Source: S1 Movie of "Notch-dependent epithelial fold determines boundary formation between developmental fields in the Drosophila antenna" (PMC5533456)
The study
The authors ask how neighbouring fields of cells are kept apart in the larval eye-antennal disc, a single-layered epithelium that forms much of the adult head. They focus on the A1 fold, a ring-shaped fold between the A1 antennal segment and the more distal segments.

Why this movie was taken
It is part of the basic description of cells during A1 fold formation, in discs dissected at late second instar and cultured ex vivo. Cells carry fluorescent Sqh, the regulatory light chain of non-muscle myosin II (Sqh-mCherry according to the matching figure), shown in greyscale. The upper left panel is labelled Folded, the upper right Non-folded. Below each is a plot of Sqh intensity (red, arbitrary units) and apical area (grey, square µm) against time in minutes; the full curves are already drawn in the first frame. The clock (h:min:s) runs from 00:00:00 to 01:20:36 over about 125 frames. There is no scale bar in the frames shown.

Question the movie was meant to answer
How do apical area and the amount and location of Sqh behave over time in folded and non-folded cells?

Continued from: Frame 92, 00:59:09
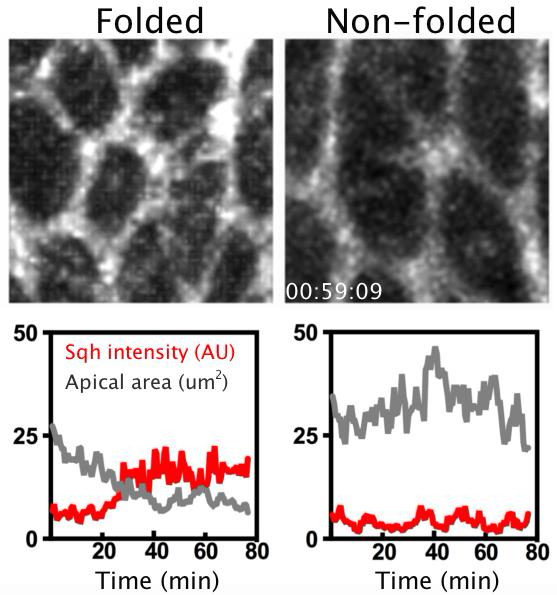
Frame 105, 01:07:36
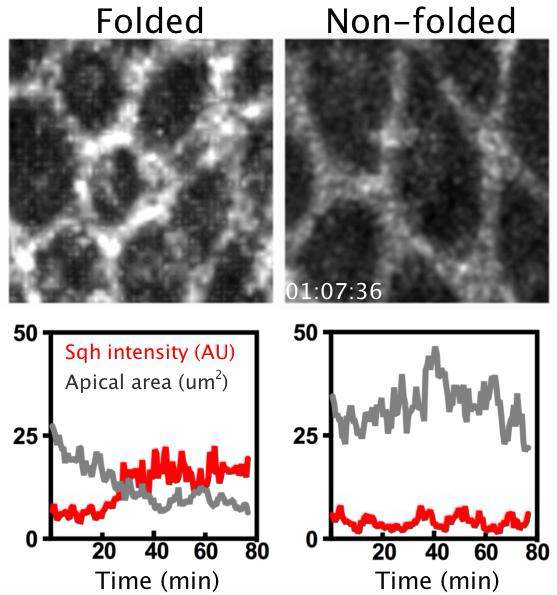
The folded cell relaxes a little further, then tightens abruptly as its myosin surges. Its apex is widest around 01:03:03, about 12 µm² on its curve, with Sqh near 12 to 13. From 01:03:42 to 01:06:57 it shrinks to about 7.5 µm² while plotted Sqh rises to about 21, then both partly rebound. Medial Sqh rises with the surge: specks spread over the apex at 01:03:42, are densest at 01:05:00, and still lie there at 01:06:18. By 01:06:57 they are confined to its lower half. This medial episode accompanies constriction, unlike the last one, so brief medial pulses may assist the junctional belt, but none has formed a lasting network. By 01:07:36 Sqh is again heaviest at the junctions, with strong vertices and a thick lower band around a small apex that still holds a curved strand.

The non-folded cell widens toward 39 µm² on its curve and takes a tall shape with a pointed upper end. Sqh stays near 2 to 4, so neighbours may be reshaping it. The tongue at 59:09 resolves into an oblique border by 01:00:27, favouring a tilted junction over medial myosin.

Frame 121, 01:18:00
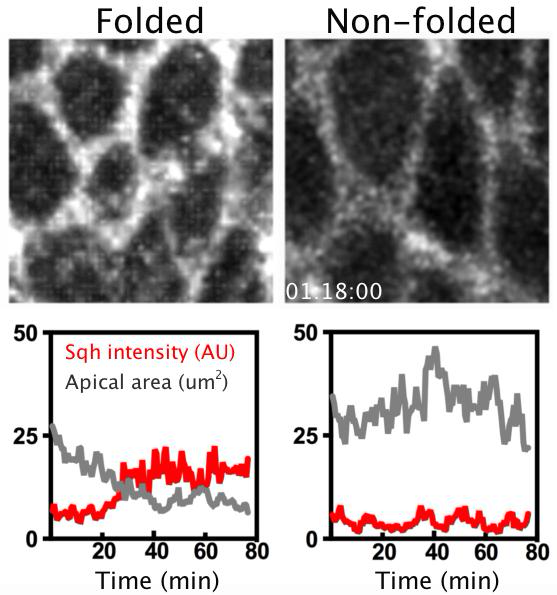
The folded cell relaxes briefly and then settles back to a very small apex with myosin still high, so the contracted state now outlasts repeated partial relaxations. The haze over its middle at 01:07:36 has cleared by 01:09:33, when the apex is wider and rounder, about 10 µm² on its curve as Sqh dips near 14, and Sqh is thick on the border facing the elongated neighbours. The apex then narrows slowly to a tiny oval inside a broad junctional belt by 01:18:00. Plotted area returns to about 7 µm², similar to its earlier minimum, with Sqh near 16 to 17. Faint medial specks come and go, still without a lasting network. An intense, compact Sqh body appears beside the cell by 01:13:27, rounds up at 01:16:03 and shrinks by 01:18:00. It lies outside the apex, so it may be a contracted junction cluster or a bleb of a neighbour.

The non-folded cell dips to about 23 µm² near 70 minutes, widens to about 35 near 76, then narrows to about 22, its lowest. Sqh brightens along a lower border only in the last steps. Junctional tension may contribute, but its upper neighbour bulges toward it, suggesting the two trade area. Its apex remains about three times larger than the folded cell's.

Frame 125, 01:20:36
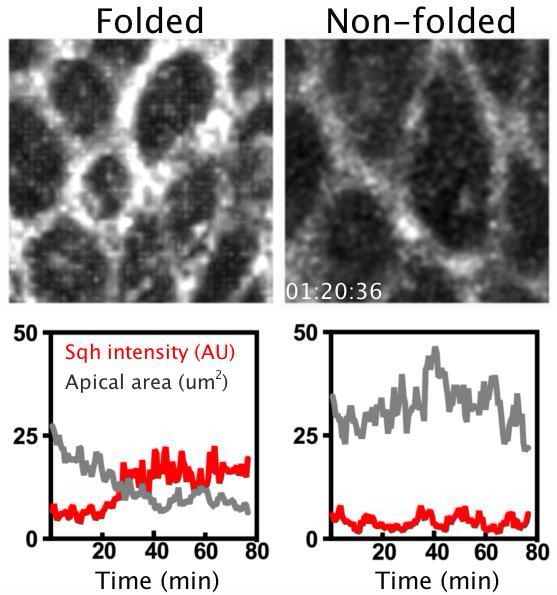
The folded cell goes through one more partial relaxation and retightening, ending with a small, round apex inside a nearly continuous junctional myosin ring. Sqh first thickens toward the elongated neighbours, then gathers in patches at opposite sides as the apex becomes longer and angular (01:19:18) and wider (01:19:57). By 01:20:36 the patches have spread into a more even ring and the apex is small again. The last stretch of its curve agrees: area rises to about 8 µm² and falls to 6 as Sqh climbs from about 15 to 19. Medial specks remain faint.

The non-folded apex broadens again in its lower half, while Sqh brightens at two lower corners and reaches about 6 on its curve, so its recent narrowing is probably another reversible fluctuation.

Overall, the folded cell loses about three quarters of its apical area as plotted Sqh roughly triples, mainly at junctions; the non-folded cell fluctuates with low Sqh. That Sqh reading follows signal per unit area, and multiplied by area it stays roughly level, so much of the rise may be the same apical myosin packed into a smaller apex. Shrinkage began before the rise, so concentrated myosin may mostly reinforce and hold constriction, but one cell of each kind cannot establish cause.

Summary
Cells that narrow their apices can bend a sheet into a fold, and myosin II on the junctional belt can supply the tension. At 00:00:00 both cells have broad apices and low, mainly junctional Sqh. The folded cell first shrinks slowly and unsteadily, from about 27 to 16–18 µm² by 00:14:57, with Sqh still near 6–8. Plotted Sqh begins a lasting rise at about 20 minutes and steps from about 10 to 17 just before 00:29:15, as area dips to about 10 µm². From then on Sqh shifts between borders and vertices while the apex partly relaxes when Sqh falls (about 11–12 µm² near 00:52 and 01:03) and retightens when it surges (near 00:53 and 01:06). The curves, whose time axis runs about 5% behind the clock, end at about 6 µm² and Sqh about 19, when a nearly continuous ring surrounds a small, round apex. Strong medial Sqh appears only in brief bursts. The non-folded apex fluctuates between about 22 and 46 µm², with Sqh about 2–8. Myosin may therefore mainly reinforce and hold constriction, though early tension could rise without more Sqh.

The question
The folded cell loses about three quarters of its apical area while plotted Sqh roughly triples, mostly at junctions and vertices. The non-folded cell fluctuates without lasting constriction, and its Sqh stays low and junctional. Compare 00:00:00, when the two are similar, with 00:35:06 and 01:20:36, when the folded cell is small and heavily outlined. The movie answers clearly for area. For amount it shows a clear rise in Sqh per unit area; multiplied by apical area, Sqh stays roughly level, so a rise in the cell's total is not shown. Neighbours' borders brighten too, so part of the change is regional. For location the answer is partial: borders are shared, focus shifts, and medial bursts (00:29:15, 00:37:03, 00:46:09, 01:05:00) last one or a few frames. Two of these come with rapid tightening and two do not. In the fly ventral furrow such pulses recur about every 85 seconds [PMC4445457], which frames 39 seconds apart barely resolve. One cell of each kind shows neither typical behaviour nor cause.

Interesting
First, constriction precedes the Sqh rise. Existing myosin may be activated first, neighbours may compress the cell, or forces may come from below the apex: two wing disc folds form through basal or lateral tension without apical constriction [PMC6218478]. I am fairly confident of the order, not the cause. Phospho-Sqh staining, imaging of whole cell depth and early myosin inhibition would test this.

Second, the apex is wider when Sqh is low (01:03:03) and small when it is high (01:06:57). Junctional tension may set apical size, or a fixed amount of myosin may simply become denser as the apex shrinks. At 00:29:15 the cell's border brightens within one step while the surroundings do not, which favours some local recruitment. Confidence is moderate for the pattern, low for the cause. Total Sqh against a membrane marker in many cells, and acute myosin inhibition, would help; in the fly mesoderm, inhibition during constriction makes apices relax at once [PMC8896829].

Third, at 01:20:36 neighbours share thick Sqh borders yet keep larger apices. Constriction of one cell may stretch another, as happens to cells flanking the fly mesoderm [PMC8896829], or the cells may constrict at different times. The size difference is clear, its explanation a guess. Tracking all cells with a membrane marker in three dimensions, then ablating single apices, would distinguish these and expose tilted borders.

